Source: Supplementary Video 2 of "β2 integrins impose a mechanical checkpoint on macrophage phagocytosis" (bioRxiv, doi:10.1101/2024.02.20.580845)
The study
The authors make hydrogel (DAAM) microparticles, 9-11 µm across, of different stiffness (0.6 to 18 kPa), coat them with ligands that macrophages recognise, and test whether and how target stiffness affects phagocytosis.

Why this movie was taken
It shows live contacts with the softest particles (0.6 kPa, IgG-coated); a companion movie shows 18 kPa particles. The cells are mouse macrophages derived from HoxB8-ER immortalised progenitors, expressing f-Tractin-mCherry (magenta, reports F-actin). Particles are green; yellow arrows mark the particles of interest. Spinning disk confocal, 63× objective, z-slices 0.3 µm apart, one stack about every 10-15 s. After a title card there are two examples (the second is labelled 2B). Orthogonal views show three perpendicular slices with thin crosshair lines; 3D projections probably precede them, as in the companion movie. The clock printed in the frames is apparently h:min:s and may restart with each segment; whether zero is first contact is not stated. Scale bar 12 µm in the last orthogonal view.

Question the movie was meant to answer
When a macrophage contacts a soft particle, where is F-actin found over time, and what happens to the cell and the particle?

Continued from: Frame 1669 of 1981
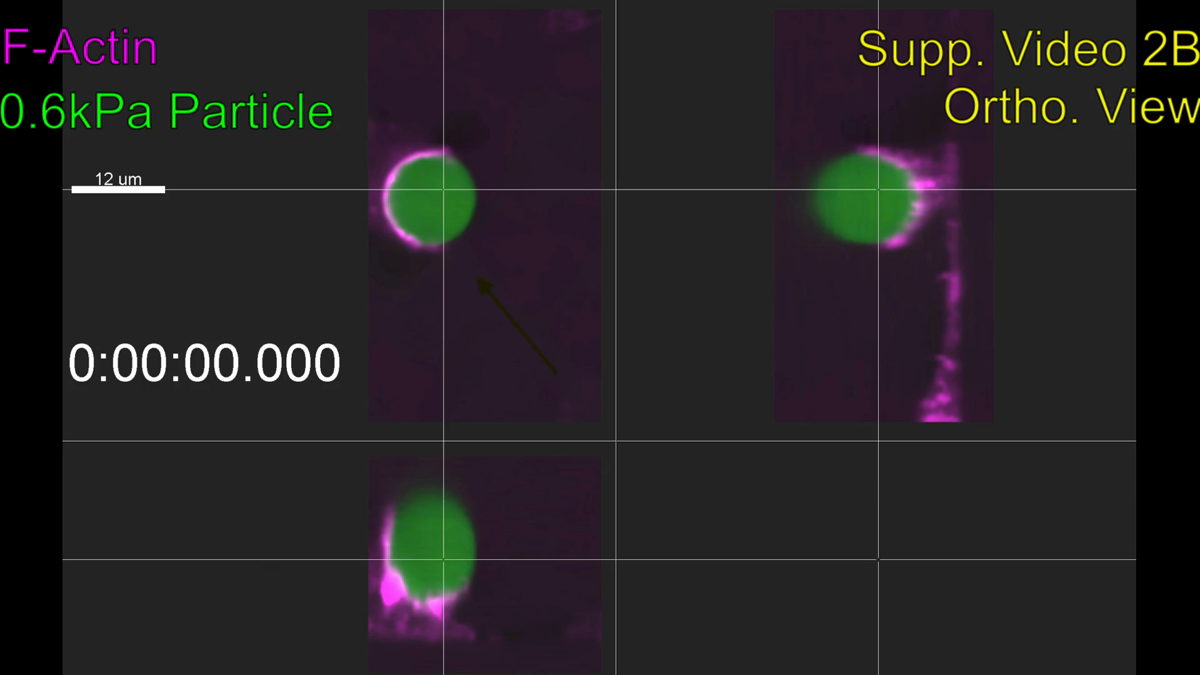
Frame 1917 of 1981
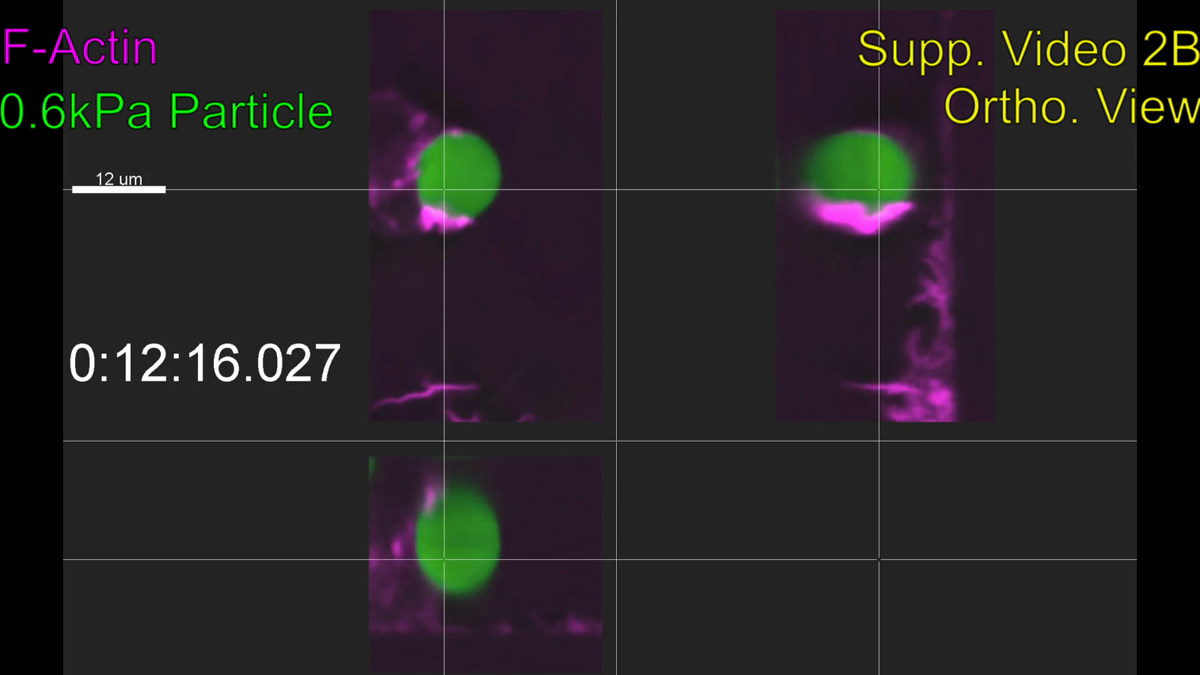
The macrophage shifts its F-actin from beneath the particle to its flanks without closing the cup. Through 6:16 short rods persist at the base, resembling the first cell's teeth, while the largest basal clump stretches up the engaged wall. At 7:31-7:46, during the collapse seen in projection, dense actin gives way to a smooth, diffuse f-tractin sleeve that still wraps both sides of the particle in the side section, so the membrane cup probably stays in place while its filaments disassemble. By 9:31 actin is nearly gone from the base in these sections, but walls remain on two sides. By 12:16 a slab about 3 µm thick covers most of the particle's height on the side facing the ruffling cell body. The rebuilt cup therefore did clear actin basally here, so my claim that it refilled throughout the engaged membrane was too broad.

The gel looks flattened and notched against the slab, probably from local pushing. The opposite face stays bare, so strong assembly is still not completing uptake.

The particle shifts about 4 µm sideways and, between about 6:30 and 8:45, rises 2-3 µm farther from the substrate before sinking partway back; rotation may contribute to the redistribution. Curved ruffles rise to its midlevel from the cell body.

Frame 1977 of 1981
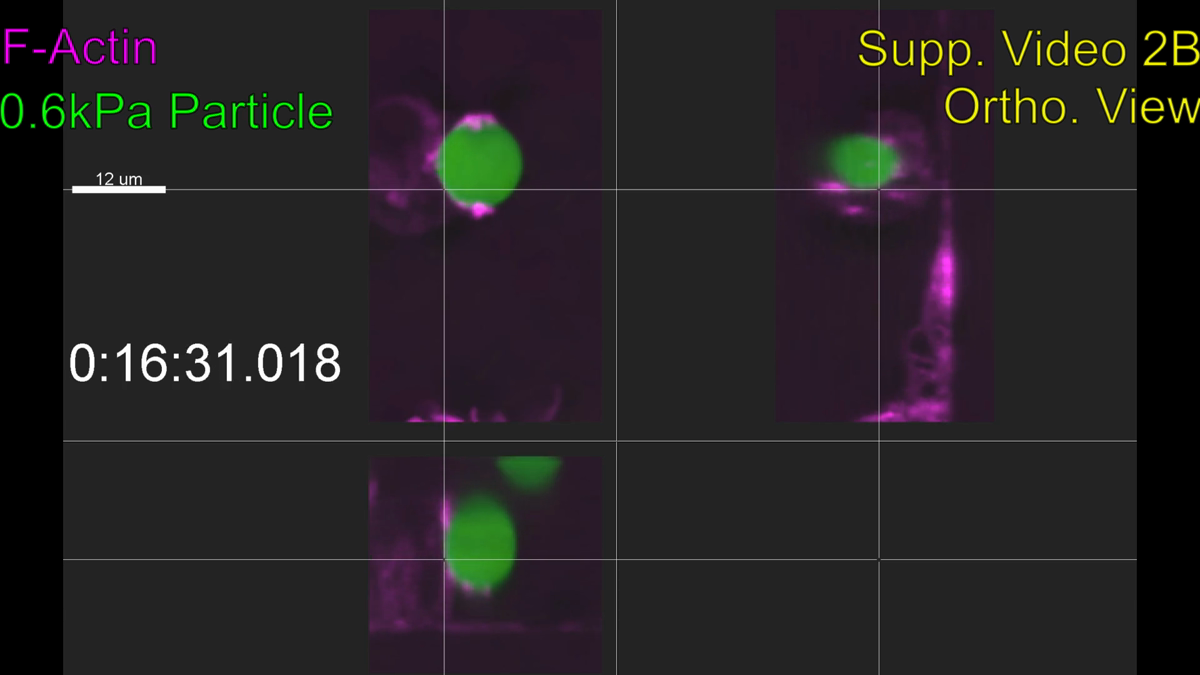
The macrophage takes its rebuilt cup apart without closing it, although some F-actin persists on the particle. The slab facing the cell body thins from about 13:30, and by 16:31 only separate clumps remain. The particle's roughly 3 µm sideways shift moves the side section off-centre and exaggerates this loss, but the slice through the particle also shows the slab shrinking, as the projection did. Meanwhile, a clump grows on the opposite flank and another swells high on the engaged wall by 14:16, later thinning. Receptor-driven assembly probably persists only in patches. Faint actin reappears near the base, so the clearance I reported was not sustained.

The gel's flattened, notched side looks rounder as the slab thins, perhaps elastic recoil. Folds rise almost to the particle by 13:31 but collapse into dense actin near the substrate by 16:31.

In both examples, actin stays dynamic and the soft particle probably deforms, yet one face remains bare: uptake starts but does not finish during recording.

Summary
Macrophages bind IgG through Fcγ receptors, whose signalling is known to drive branched actin assembly into a cup that normally advances and closes. Here, two macrophages build strong F-actin cups on 0.6 kPa particles but close neither. The first already has a shallow cup at clock zero. Its walls rise from about 2-3.5 to 5 µm by 12 minutes, and by about 30 reach 8 µm on the cell-facing side but only 6-7 µm elsewhere, then stay near the particle's widest part until 40, while actin teeth keep exchanging at the base.

The second has a lopsided cup, high on one side and low on the other. Its margin recedes at first; its dense F-actin collapses between 7:01 and 7:31, returns as a marginal band by about 9:31, refills by 11:16, then thins to separate clumps by 15:31-16:31. The bare strip seen in projection widens from about 4 to 6.5 µm, narrows to 3 after the rebuild and widens again, so ground is gained and lost. Both cell bodies keep making folds or ruffles, so protrusive capacity persists. Probably receptors keep assembly going, but on a yielding gel its force deforms the particle instead of driving closure.

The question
F-actin stays concentrated in a partial cup: walls and clumps around the engaged side, with puncta or short rods at the base that clear only temporarily. It remains dynamic, but no complete shell forms. The cells ruffle and remodel; the particles shift a few micrometres (the second also rises 2-3 µm off the substrate around its collapse), probably deform, and stay uninternalised while recorded.

The movie answers clearly where F-actin goes and that uptake is incomplete (frames 709-1353 in section; 1521-1613 and 1669-1977). It answers the stall only partly: contact starts before clock zero, recording ends at 40 and 16.5 minutes, and only two contacts appear. It contains no stiffer particles, so alone it cannot show that softness is the cause. In the companion movies an 18 kPa contact is enclosed within about four minutes, and another 0.6 kPa contact eventually closes, so softness more likely slows closure than forbids it.

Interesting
1. The second macrophage loses most cup F-actin within about 30 seconds. Nearby puncta thin and the cell body starts ruffling shortly beforehand, and a diffuse f-tractin sleeve stays around the particle. A calcium pulse activating actin-severing proteins could reset the cup. The collapse is clear; its cause is a guess. Image a calcium indicator with f-Tractin, then buffer calcium or deplete gelsolin.

2. Basal teeth reach 1-2 µm into the first particle, and the gel narrows by about 1 µm inside the cup while its outer part keeps its width. Force may go into pinching gel and pushing a bulge ahead of the rim; Arp2/3-driven teeth squeeze targets in other macrophage cups too (PMC8585483). I am moderately confident, given axial blur. Reconstruct particle shape in 3D while inhibiting myosin II or Arp2/3.

3. The second macrophage's wall passes the particle's widest part on one side (frame 1669), yet the opposite face stays bare. Reach alone may not limit closure; spreading around the circumference may. The asymmetry is clear, its meaning uncertain, since uneven IgG could produce it. Map IgG, Fcγ receptors, active integrins and PIP3 around the rim on soft and stiff particles.

